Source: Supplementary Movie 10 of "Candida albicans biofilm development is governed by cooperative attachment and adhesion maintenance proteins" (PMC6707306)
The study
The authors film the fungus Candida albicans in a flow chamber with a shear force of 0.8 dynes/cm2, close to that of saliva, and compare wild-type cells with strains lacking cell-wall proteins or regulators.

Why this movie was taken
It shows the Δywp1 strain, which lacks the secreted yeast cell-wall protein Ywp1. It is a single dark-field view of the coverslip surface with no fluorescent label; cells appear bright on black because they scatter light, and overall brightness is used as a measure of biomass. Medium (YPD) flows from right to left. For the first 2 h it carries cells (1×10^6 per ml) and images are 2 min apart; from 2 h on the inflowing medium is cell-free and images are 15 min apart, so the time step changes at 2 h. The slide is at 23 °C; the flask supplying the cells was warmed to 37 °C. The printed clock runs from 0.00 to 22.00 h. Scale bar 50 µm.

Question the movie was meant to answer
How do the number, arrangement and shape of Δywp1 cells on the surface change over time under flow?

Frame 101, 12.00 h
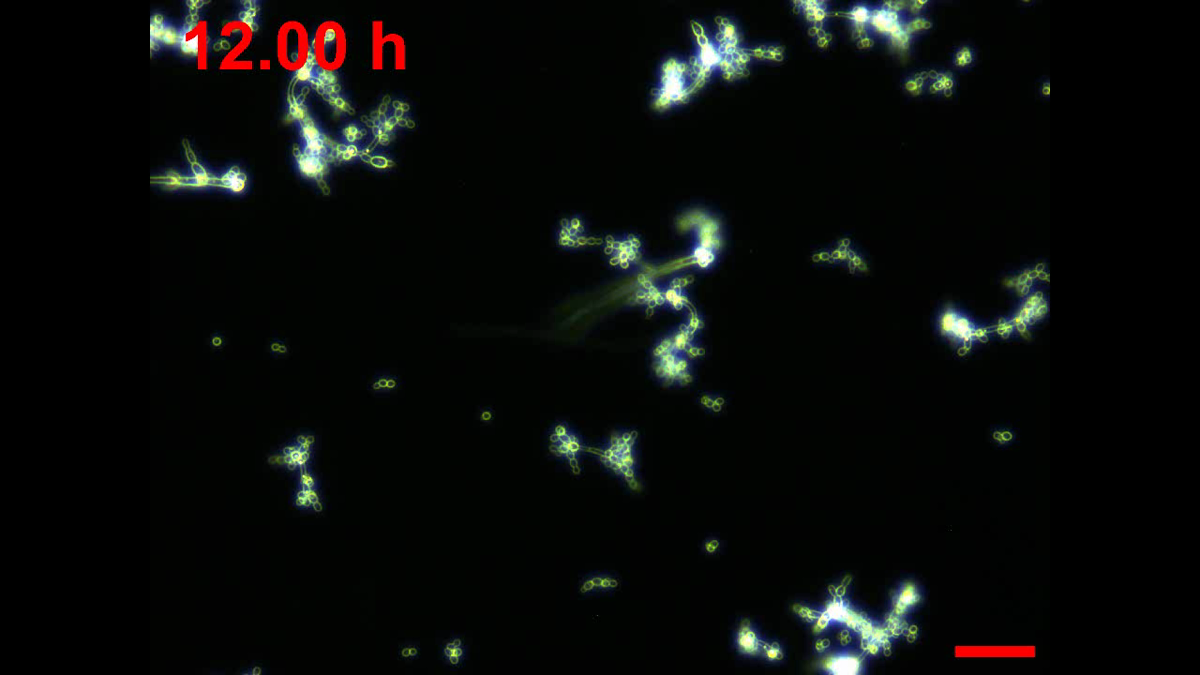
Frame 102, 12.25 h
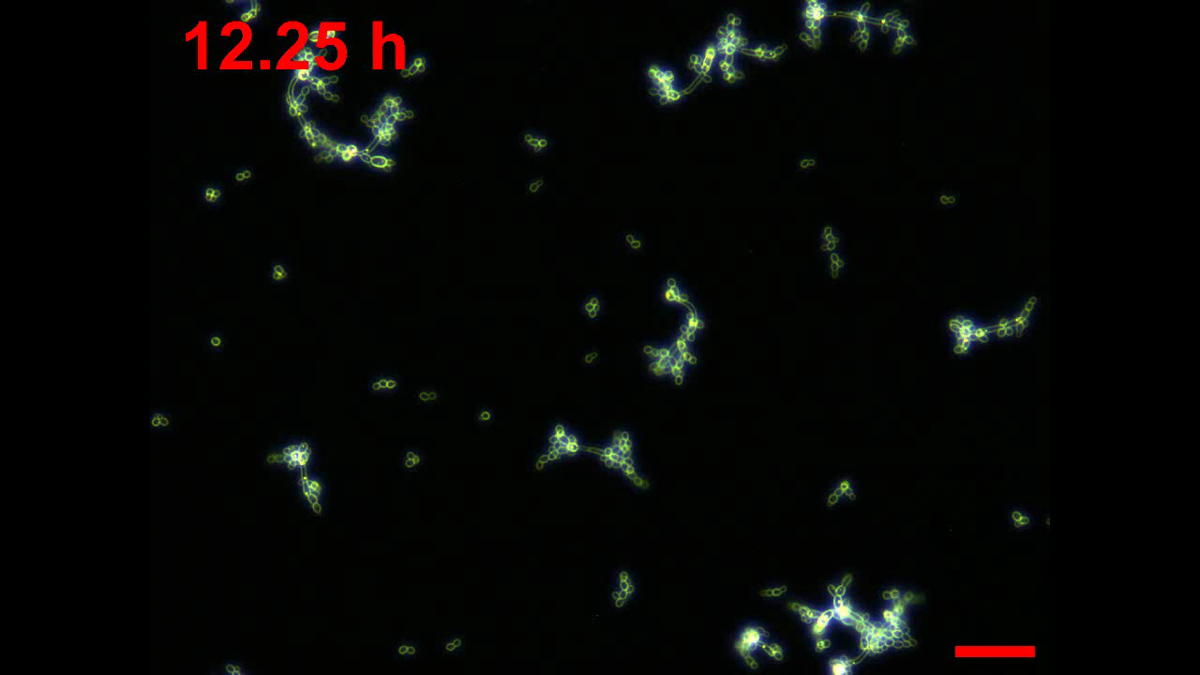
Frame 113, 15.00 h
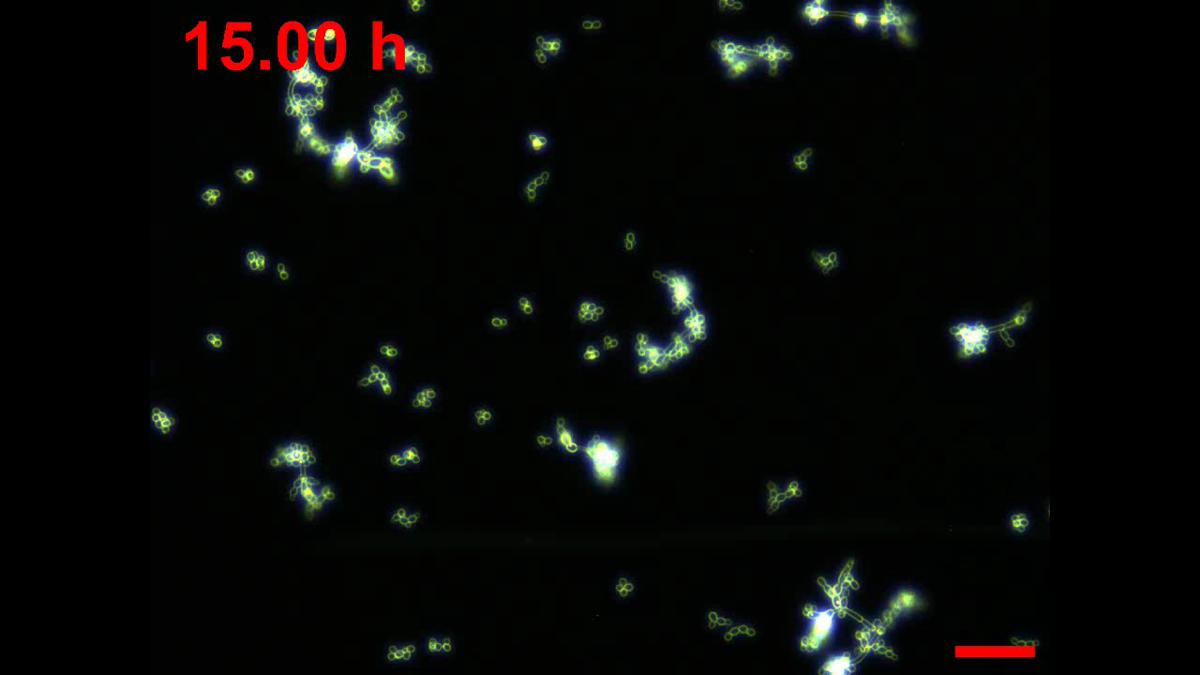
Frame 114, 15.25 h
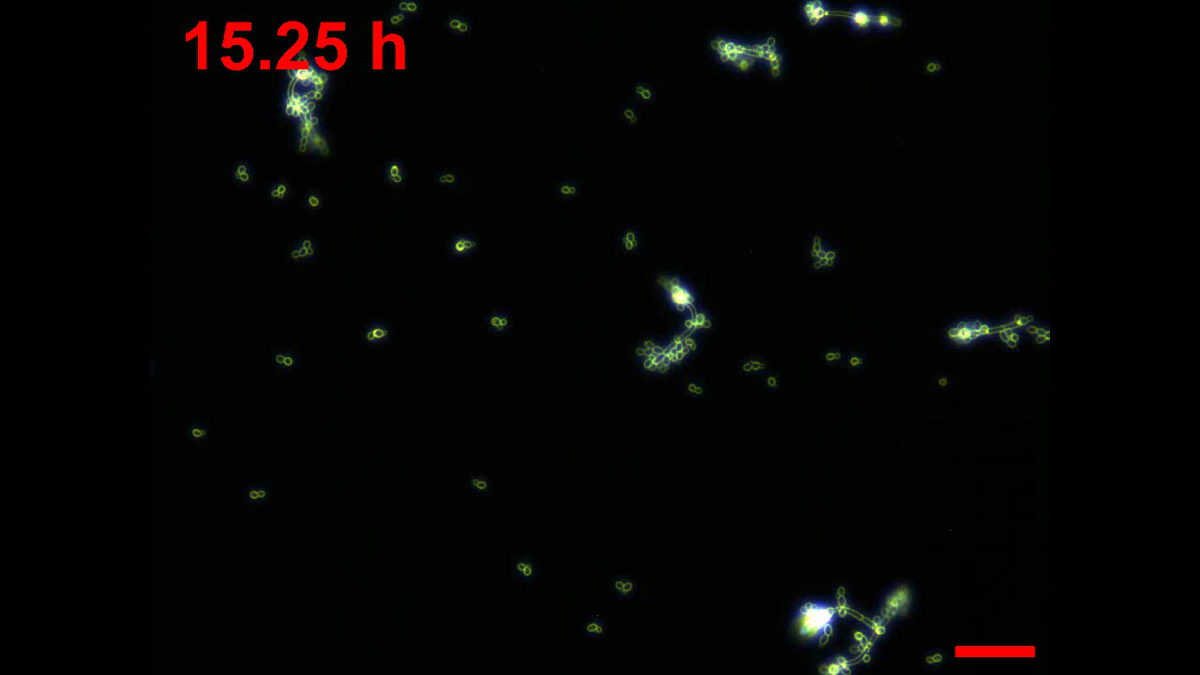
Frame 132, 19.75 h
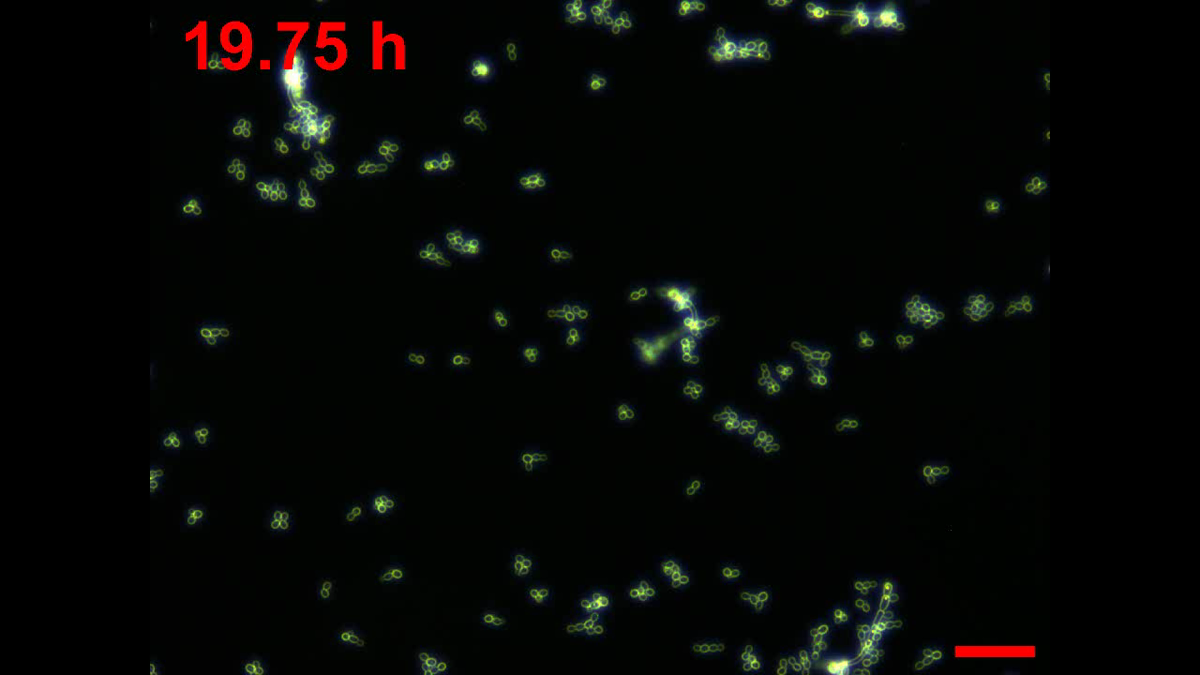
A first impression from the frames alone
Settlement comes in bursts faster than the original seeding, although the inflow is cell-free. Seen: about 20, 25, 35 and 60 new bodies appear in successive bursts (the third spread over two steps), with little settlement between them. The 21.00 h burst is at least 4 bodies per min, against roughly 1.3 per min between 0.00 and 0.73 h, when inflow carried 1x10^6 cells per ml. Inference: the passing suspension was several times denser, the cells stuck better, or the flow briefly stopped and let cells sediment. A stop followed by a restart surge would explain loss and arrival within one 15-min step. The rising burst size could reflect a growing upstream population. A still-attached surplus of cells leaving upstream would thus feed new colonies, making the field part of a larger shed-and-settle cycle.

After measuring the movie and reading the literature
Yeast land in sudden bursts despite cell-free inflow
In this one movie, hours after the incoming liquid was made cell-free, new yeast cells kept landing on the glass in sudden bursts, so that 65 of the 73 separate bodies seen at 18 h had no continuous link to anything there at 12 h; where they came from and what triggered the bursts was not seen.

What cannot be tested comes first. The movie shows neither the upstream surface nor the flow, so the source of the late cells and the trigger of their arrival are inferred. My attempt to read suspended density from streaks failed.

What is seen is that settlement does not end when the inflow becomes cell-free. In this Δywp1 movie, yeast bodies appear on bare glass in seven waves from 12.25 h: 21, 26, 41, 30, 19, 24 and 99, with little between. Arrivals are ten times more uneven than any of 20,000 even-arrival simulations, and the field does not drift. The first reader was right about bursts but missed three, and size does not rise steadily. Only 1 of 7, at 21.00 h, clearly beats the seeding average (4.5, or 3.2 persisting, against 1.3 per minute; seeding opened at 2.1).

The boldest claim kept is that 65 of 73 bodies at 18 h have no continuous link to 12 h. The tracker was checked: 94-100% of bodies link across five quiet windows and 31 of 40 across a sixth, and 9 of 9 link in Δbcr1. The 8 linked bodies still hold 42% of the bright area, so biomass is less replaced than body number.

Bursts also occur in wild type, Δefg1 and Δhyr1, not clearly in Δhwp2, and not in Δbcr1: 3 of 5 other movies, one per strain. They are therefore not unique to the Δywp1 movie; no more is claimed.

Shedding upstream is the likeliest source. Newcomers share no displacement with bodies just lost and are scattered as at random; at 21.00 h persisting arrivals exceed losses 48 to 7. Resettled local pieces remain possible at 15.25 h (28 lost, 26 gained). A mechanical disturbance fits some bursts: after 12.25 h all 6 heavy-loss steps also bring arrivals. But brightness falls sharply in only 2 of 7 bursts, three bring many cells with few losses, a wild-type burst has none, and some loss steps bring no burst. Better sticking is not supported by retention.

The paper says no new cells were added, plots attachment for two hours only, and does not discuss resettlement. A Δhyr1 biomass curve does rise abruptly, without comment. The kind of event is known: the same group wrote that new colonies form from cells detached upstream. What remains new is burst timing and the extent of replacement, which matters when late biomass is read as growth and retention alone.

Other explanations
(1) Remnants or shifted pieces of local colonies: about 12% as main cause. For: losses and arrivals coincide, 28 lost and 26 gained at 15.25 h, and random scatter does not exclude pieces that travelled far. Against: no shared displacement (3 votes, null 95th percentile 4), 48 persisting arrivals against 7 losses at 21.00 h, and 30 arrivals with none lost in wild type. (2) Filter breakthrough, a contaminated growth flask, or leftover cells in inlet tubing or valves: about 15%. Four return filters down to 0.22 µm and a mixed flask predict steady rather than burst arrival, but images cannot exclude it; near-absence in Δbcr1 fits any source that varies between runs. (3) Pump stop and sedimentation of an ordinary suspension: a trigger, not a source; untested. (4) Newcomers stick better: retention does not support it. 12.25 h cohort 14 of 16 at 14.25 h then 0 of 16 at 15.25 h; 16.75 h cohort 34 of 41 after 5 h; seed cohort 64 of 70 at 5.00 h, 28 at 7.50 h. Capture probability was not measured. (5) Drift, focus or splice: rejected; surviving colonies keep their places and newcomers persist and bud.

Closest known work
Nearest, opened (passages): PMC5715965, same lab and chamber, wild type at room temperature: 'new colonies continuing to form from cells that had detached upstream of the imaged region'. Same: resettlement in supposedly cell-free flow. Left as new: that it comes in bursts, their counts and rates, and how much of a late field they replace. PMC2847914 (opened, passages): C. albicans under flow sheds mostly yeast continuously, and shed cells adhere better in wells; no resettlement imaged. PMC5460265 (opened, passages): an air bubble scrapes and rearranges P. aeruginosa; the same class of disturbance, different organism. PMC2647545 (abstract only): abrupt detachment of early C. albicans biofilm; loss only.

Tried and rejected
Streak detector for suspended density or flow speed: confounded by static features, no usable result. Rigid shift of lost to new bodies: nothing above null in 4 bursts. Clustering of newcomers: none in 4 bursts, which gives no positive evidence of direction either. The looser detector counts rearrangement in crowded fields (5.50 h: 29, against 0 by the strict one), so bursts before 12 h are not claimed and the wild-type figure of 71 is replaced by 30. Common operator clock: Δywp1 and Δefg1 both lose over half their brightness at 7.50 h (-54%, -75%), but most bursts share no time across movies; inconclusive. The first version's rate range for the smaller bursts, its '4 of 5 movies', its 60% for a mechanical trigger and its statement that bursts are a property of the chamber were too generous and are corrected here.

